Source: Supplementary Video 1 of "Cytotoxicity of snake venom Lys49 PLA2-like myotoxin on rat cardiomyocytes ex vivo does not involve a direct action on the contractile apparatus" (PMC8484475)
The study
The authors isolate single ventricular heart muscle cells from adult male Lewis rats and test what Myotoxin II (Mt-II) does to them. Mt-II is a Lys49 phospholipase A2 homolog, without enzymatic activity, from the venom of the snake Bothrops asper.

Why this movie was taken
It is part of the basic description of the toxin's general effect on intact cells. Living cells adhere to a laminin-coated glass coverslip in a well of HEPES solution. After a short baseline, a bolus of Mt-II solution is gently added, to a final 50 µg/mL. Bright-field, 20X, single view, no fluorescent marker; the methods give a microscope surface preset to 37 °C. Viable cells at the start are rod-shaped with clear edges and visible striations; cells without these traits were probably damaged during isolation. A corner label reads "Baseline" on an otherwise black opening frame; the last frame is black too. Frame interval, total duration and scale bar are not stated. Electrical pacing is not mentioned for this movie.

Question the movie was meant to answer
Does adding Mt-II change the shape or movement of intact cardiomyocytes, and how do individual cells in the field compare?

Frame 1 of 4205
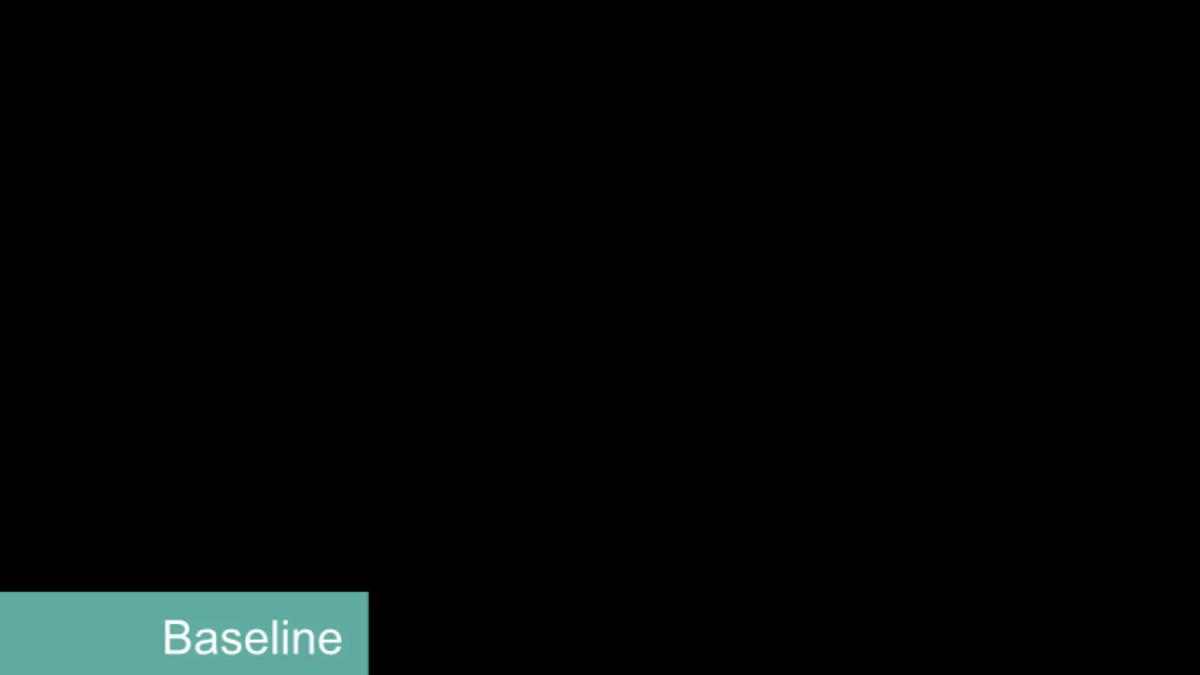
The system is a set of single ventricular cardiomyocytes from adult rat heart, held by laminin on glass. Each healthy cell is a rod packed with aligned myofibrils, whose sarcomeres give the striations seen in bright field. The sarcolemma keeps calcium about ten-thousand-fold lower inside than out. In a normal beat, depolarization opens L-type channels in the T-tubules, the entering calcium triggers ryanodine receptors to release more from the sarcoplasmic reticulum, and the sarcomeres shorten; SERCA and the sodium-calcium exchanger then clear the calcium and the cell relengthens. Without pacing, intact rat myocytes are usually quiescent, with occasional spontaneous twitches or calcium waves.

Mt-II cannot hydrolyse phospholipids, yet in skeletal muscle related work shows that such Lys49 homologs disrupt the plasma membrane and let calcium in. If it does the same here, myocytes should contract abnormally and perhaps shorten irreversibly into hypercontracture, while membrane lysis without sustained crossbridge activity could leave rods less changed. Cells already damaged during isolation serve as an internal comparison.

No cell is visible yet: the opening frame is black apart from the "Baseline" label, which places the preparation before toxin. The cells' shape, striations and resting activity therefore remain to be established.

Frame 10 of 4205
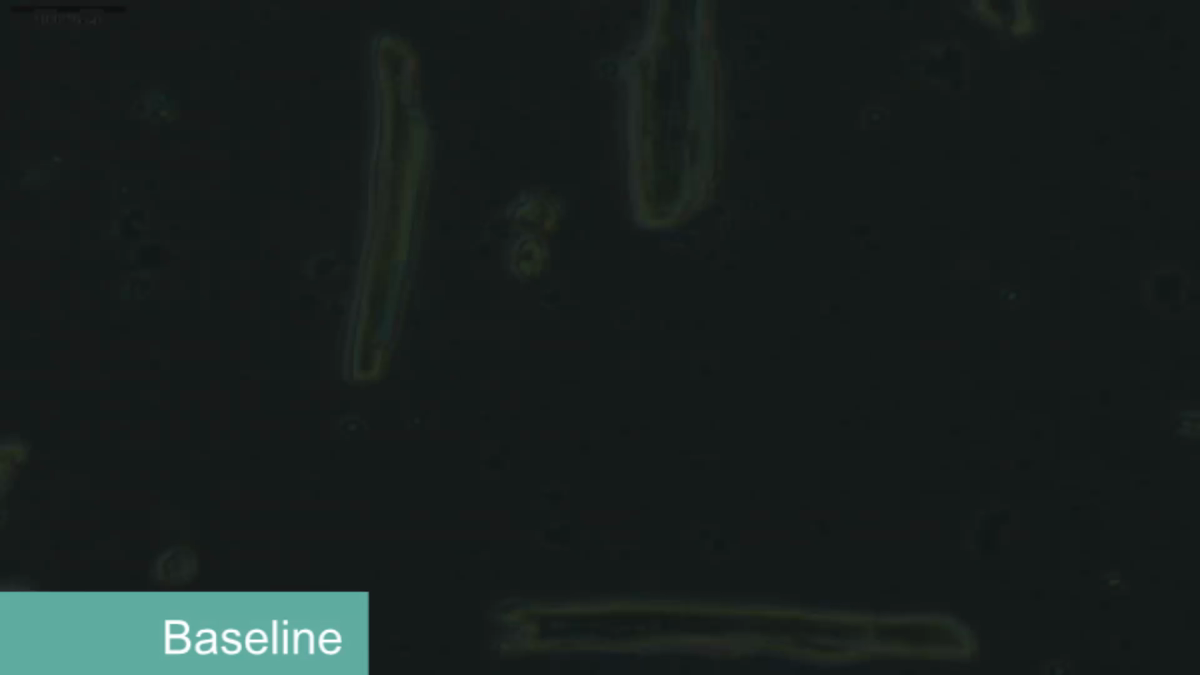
Before toxin, at least three cardiomyocytes are holding the elongated form of relaxed adult ventricular muscle. Two rods lie roughly parallel, the wider one only partly in view, and a third lies nearly at right angles to them, each with a continuous outline and many times or several times longer than wide. That length argues against hypercontracture: cytosolic calcium is probably low enough, and ATP sufficient, for crossbridges to stay detached while titin and the cytoskeleton hold the sarcomeres at resting length. The third rod has one more ragged end, perhaps where an intercalated disc was pulled apart during isolation.

The small rounded bodies between the rods are no wider than a myocyte, so they are more likely non-myocytes or cell fragments than whole collapsed myocytes.

The cells emerge only because the movie is fading in, so no contraction can be inferred. Striations are not yet resolvable, leaving viability supported by shape alone.

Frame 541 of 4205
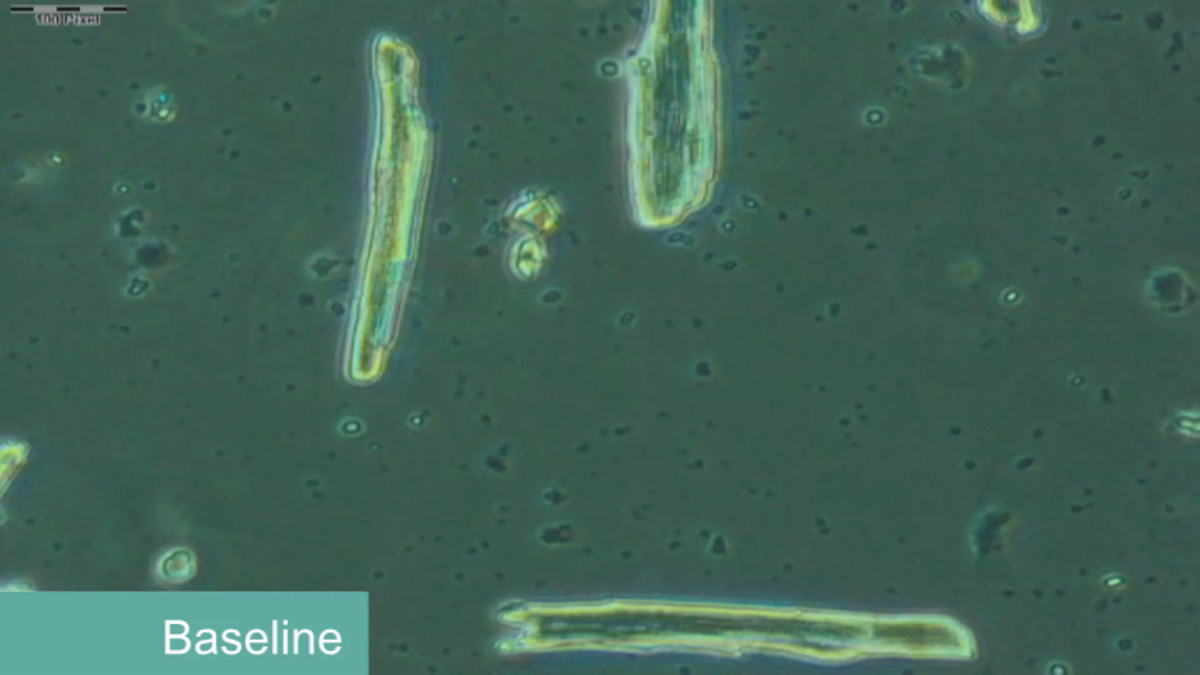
Still without toxin, the three cardiomyocytes hold a stable resting length, but the preparation is not fully quiescent. The crosswise rod gives one clear spontaneous twitch: both ends draw in together, shortening it by about 3–4%, and it is back at full length at the next sampled instant. Such a brief, complete relaxation fits one calcium release from the sarcoplasmic reticulum that SERCA and the sodium-calcium exchanger then clear. The narrower rod shows no twitch, and the visible part of the wider rod does not move.

Two more cells are only partly in view at the field's edges, and both twitch repeatedly, one of them about a dozen times at irregular intervals. Without pacing, these are probably spontaneous calcium waves in cells that already carry some extra calcium after isolation. Twitching alone therefore cannot be read later as a toxin effect; a change in rate, or a failure to relengthen, could be.

The wider rod shows lengthwise streaks, consistent with myofibrils and rows of mitochondria, although cross-striations are not convincingly resolved. The refractile bodies between the rods stay unchanged, as inert fragments or dead cells would.

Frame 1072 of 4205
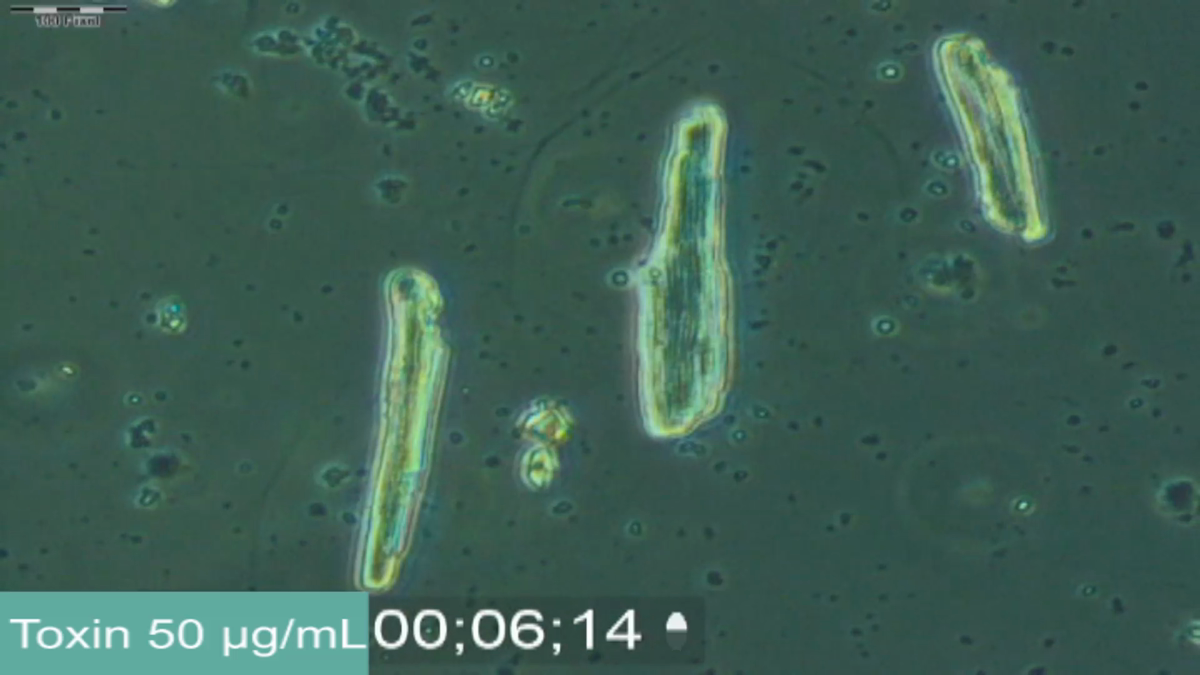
One cardiomyocyte begins to contract abnormally at a clock reading of about five to six seconds after Mt-II addition, if the last field counts video frames. The narrower rod keeps its resting length while solution flows past, then draws in one end, losing under a tenth of its length. The narrow segment beyond its step thickens into a blunt knob, while the rest stays straight. Force confined to one end suggests local calcium overload, perhaps where Mt-II first made the sarcolemma leaky. Small back-and-forth movements of that end appear on top of the shortening, as if calcium waves were starting there, but the end does not return to its old position.

Before this, loose, compact, granular cells are swept through by the incoming solution. They were already collapsed when they arrived, so they need not be toxin victims.

The wider rod, now wholly in view after the field was moved, keeps its length and streaks. The fourth, shorter rod enters fully; it is one of the cells that twitched at the field's edge at baseline, and its free end keeps twitching. The crosswise rod is still elongated when it leaves view.

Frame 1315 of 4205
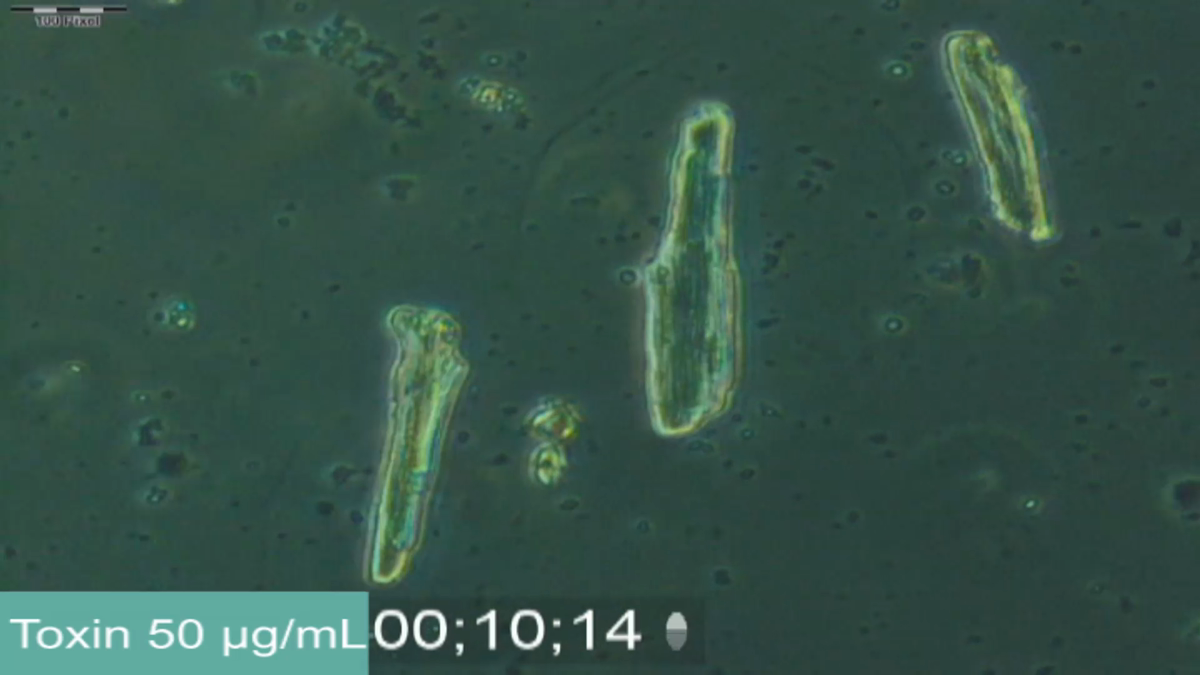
The narrower cardiomyocyte now twitches rhythmically while it shortens for good. Its knobbed end jerks in and out roughly three or more times per clock second, by about 3% of cell length, and each relaxation is incomplete, so the resting length falls by about an eighth over four clock seconds. Neighbouring fragments and the wider rod's broad end do not move with it, so the motion is the cell's own. This looks like repeated calcium waves riding on a rising resting calcium: the sarcoplasmic reticulum still releases calcium and takes it back up, but leak through the sarcolemma probably outpaces its removal. In rat hearts, cells permeabilised with saponin show similar high-frequency calcium waves with oscillatory contractions, out of step between cells (PMC9842683). Relaxation between twitches also means crossbridges still detach, so ATP is not exhausted.

The knobbed end flares sideways and becomes lobed, while the opposite part stays a straight rod; the lobes could be early blebs or folded membrane.

The wider rod keeps its length and outline. The fourth rod also twitches at its free end, at its own rhythm, without clear lasting shortening, so the cells are responding independently.

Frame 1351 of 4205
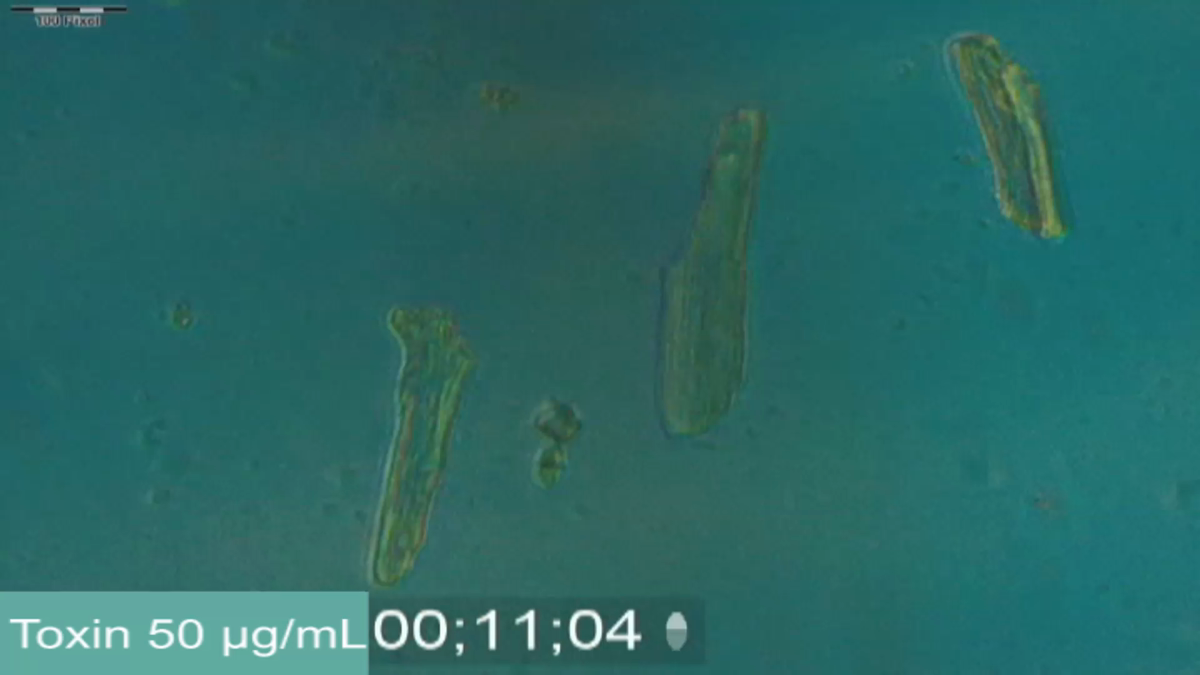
The cardiomyocytes are being pushed by moving solution, on top of the twitching already under way. The wider rod's narrow end swings sideways and stays tilted while its broad end barely shifts, and its end-to-end length does not measurably change. Sarcomere shortening would pull the ends together, so this looks like passive bending of a rod held more firmly by laminin at its broad end. The shorter fourth rod broadens and its far end swings out, then mostly returns within a fraction of a clock second. Because it moves at the same moment as the wider rod, flow is the likelier main cause, but this cell was already twitching and a contraction may add to it. The strong lighting swings fit fluid or a pipette disturbing the optical path, so contrast loss is not evidence of membrane lysis.

The narrower rod stays shortened, with its flared end drawn in, consistent with continuing contracture, but its twitches cannot be followed reliably through the lighting change.

Solution may still be arriving, so the onset on the clock is not a proven delay after toxin contact.

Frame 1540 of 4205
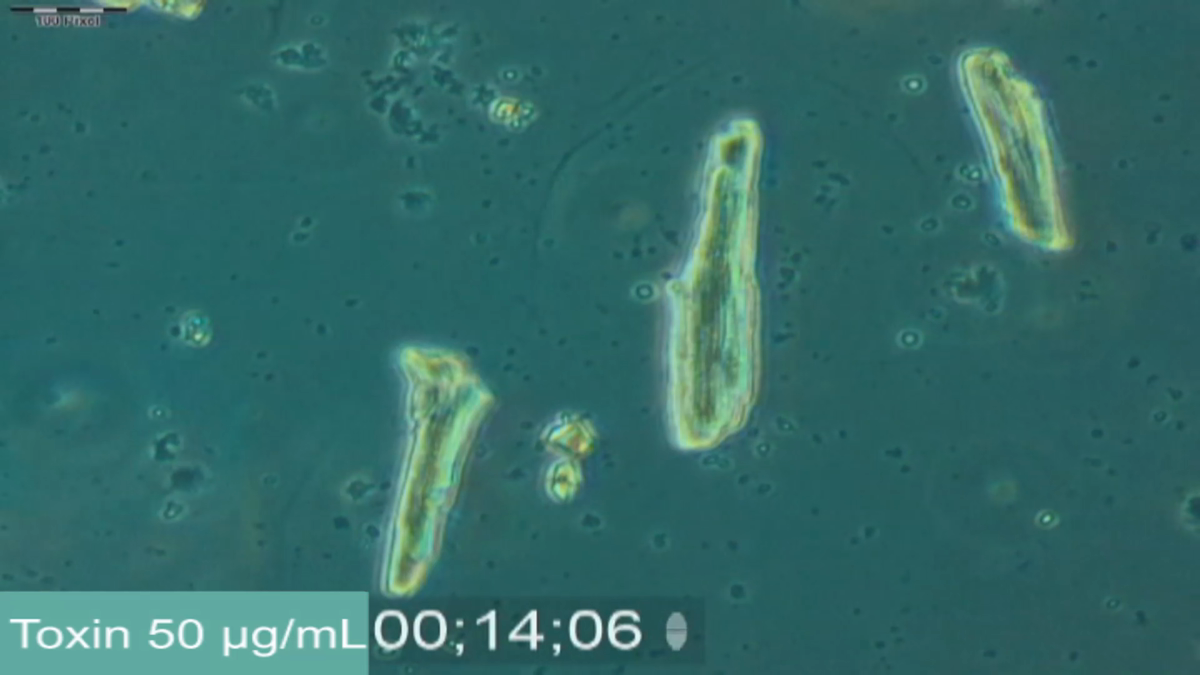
The narrower cardiomyocyte keeps twitching while its contracture advances steadily, and the two processes are now clearly separable. Its flared end jerks in and out about three or more times per clock second, and under this rhythm the resting length falls by about a tenth in roughly three clock seconds. The opposite tip makes small matching inward movements late in the interval, so the contraction is beginning to engage the whole cell rather than one end. Probably each calcium wave shortens the cell briefly, while steady calcium leak leaves a few more sarcomeres locked short after every one. The repeated partial relaxations argue against rigor as the main force at this stage, because crossbridges that detach still have ATP. The flare's lobes compact into a blunt wedge, which favours crumpled membrane and sarcomeres over detaching blebs.

The fourth rod twitches too, out of step with the narrower cell, and keeps its resting length. The wider rod does not visibly twitch or shorten, and its outline and lengthwise streaks return sharply as the lighting settles, confirming that the earlier contrast loss was optical, not lysis. It could still have a silent leak.

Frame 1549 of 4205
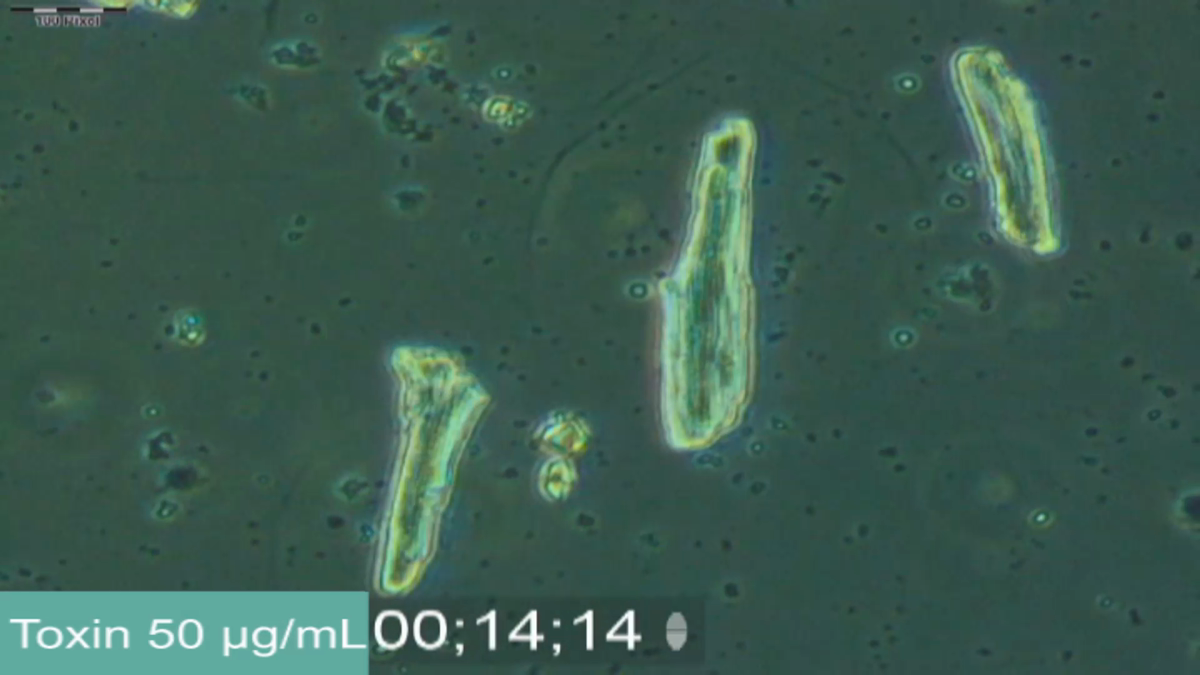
The narrower cardiomyocyte goes through part of a twitch cycle in this roughly quarter-second interval, while its resting length shows no lasting change. Its two ends move apart and then together by a few per cent of cell length, in opposite directions, as expected when the whole cell relaxes and contracts again. A cell in fixed rigor would not relengthen at all, so crossbridges are still cycling and calcium is still being partly cleared between waves. The interval is too short to tell whether contracture has advanced.

The wider rod keeps its length, outline and lengthwise streaks, so it shows no sign of calcium overload strong enough to shorten it. The fourth rod's free end shifts without lasting shortening, consistent with the twitching it has shown since baseline. Illumination changes abruptly as well, pointing to a renewed disturbance of the preparation or optics, so the altered contrast inside the rods is not evidence of membrane lysis.

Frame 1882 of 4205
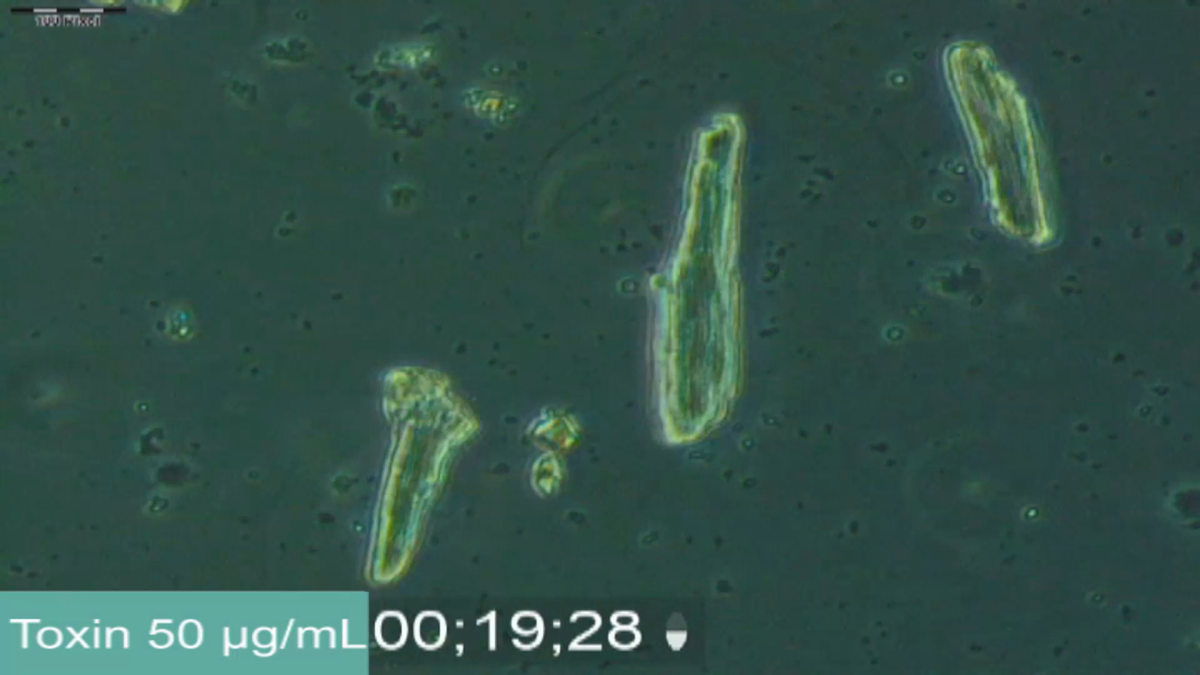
The narrower cardiomyocyte keeps shortening while it twitches, and both of its ends now take part. Over about five and a half clock seconds the resting length falls by roughly an eighth, more slowly toward the end. About three quarters of this comes from the flared end, but the opposite tip also gives way and creeps inward, so its grip on the laminin is no longer fixed. On top of this, the two ends jerk toward each other and apart at least three times per clock second, by about 4% of the cell's length, which shows that contraction now spreads through the whole cell with each wave. The flare turns from a folded wedge into a coarse, granular cap, while the remaining shaft keeps its straight edges. Probably the sarcomeres near the injured end have collapsed into disordered clumps, while those in the shaft still contract and partly relax.

The fourth rod's free end twitches at its own rhythm, without clear lasting shortening. The wider rod keeps its length; its narrow end makes only faint movements. A small rounded bump at its shoulder looks more distinct, but changing focus or attached debris could explain it as well as an early bleb.

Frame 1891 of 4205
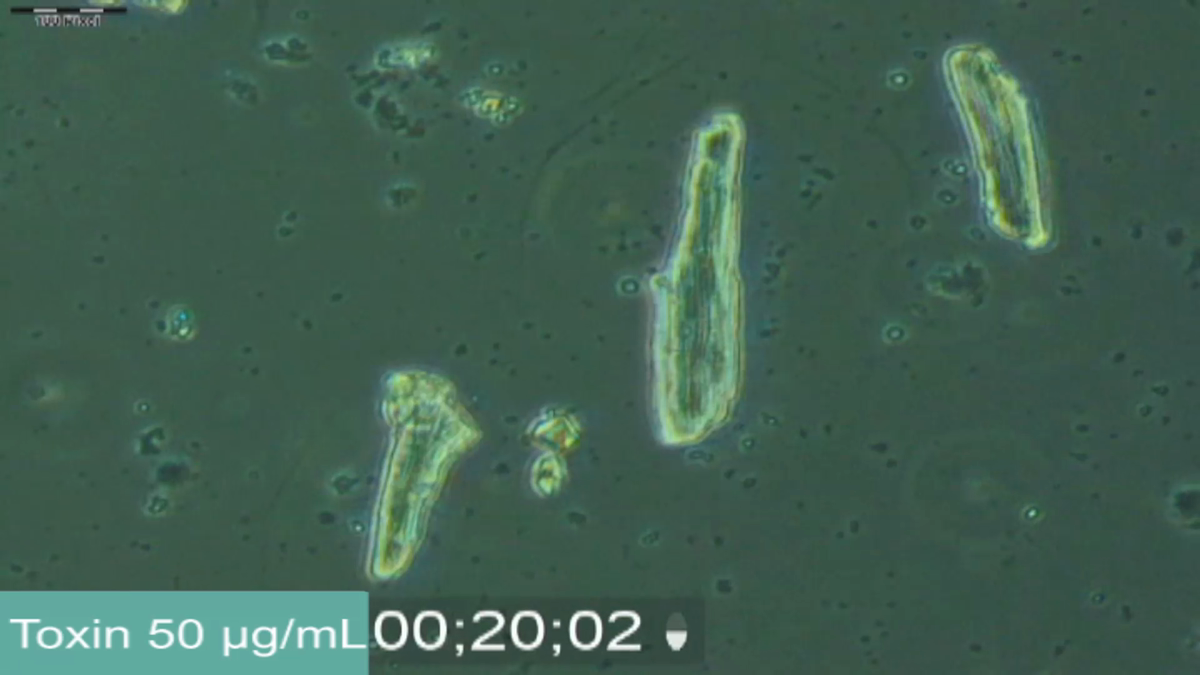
The narrower cardiomyocyte makes one twitch here rather than a lasting step of contracture. Both ends draw toward each other and the cell shortens by about 3%, back to a length it had already reached at the peak of the previous twitch. The opposite tip retreats as well as the flared end, so each wave pulls on the whole cell, including the shaft, whose edges remain straight below the granular cap. Any broadening of the shaft is too small to separate from the change in lighting. The rhythm means that calcium is still being released and partly taken back up, even though the cell never regains its rod length.

The clock runs on without a gap, so the abrupt brightening is a lighting change and not a cut.

The wider rod keeps its length and lengthwise streaks. The fourth rod's free end moves again without clear lasting shortening, in keeping with its own twitching.

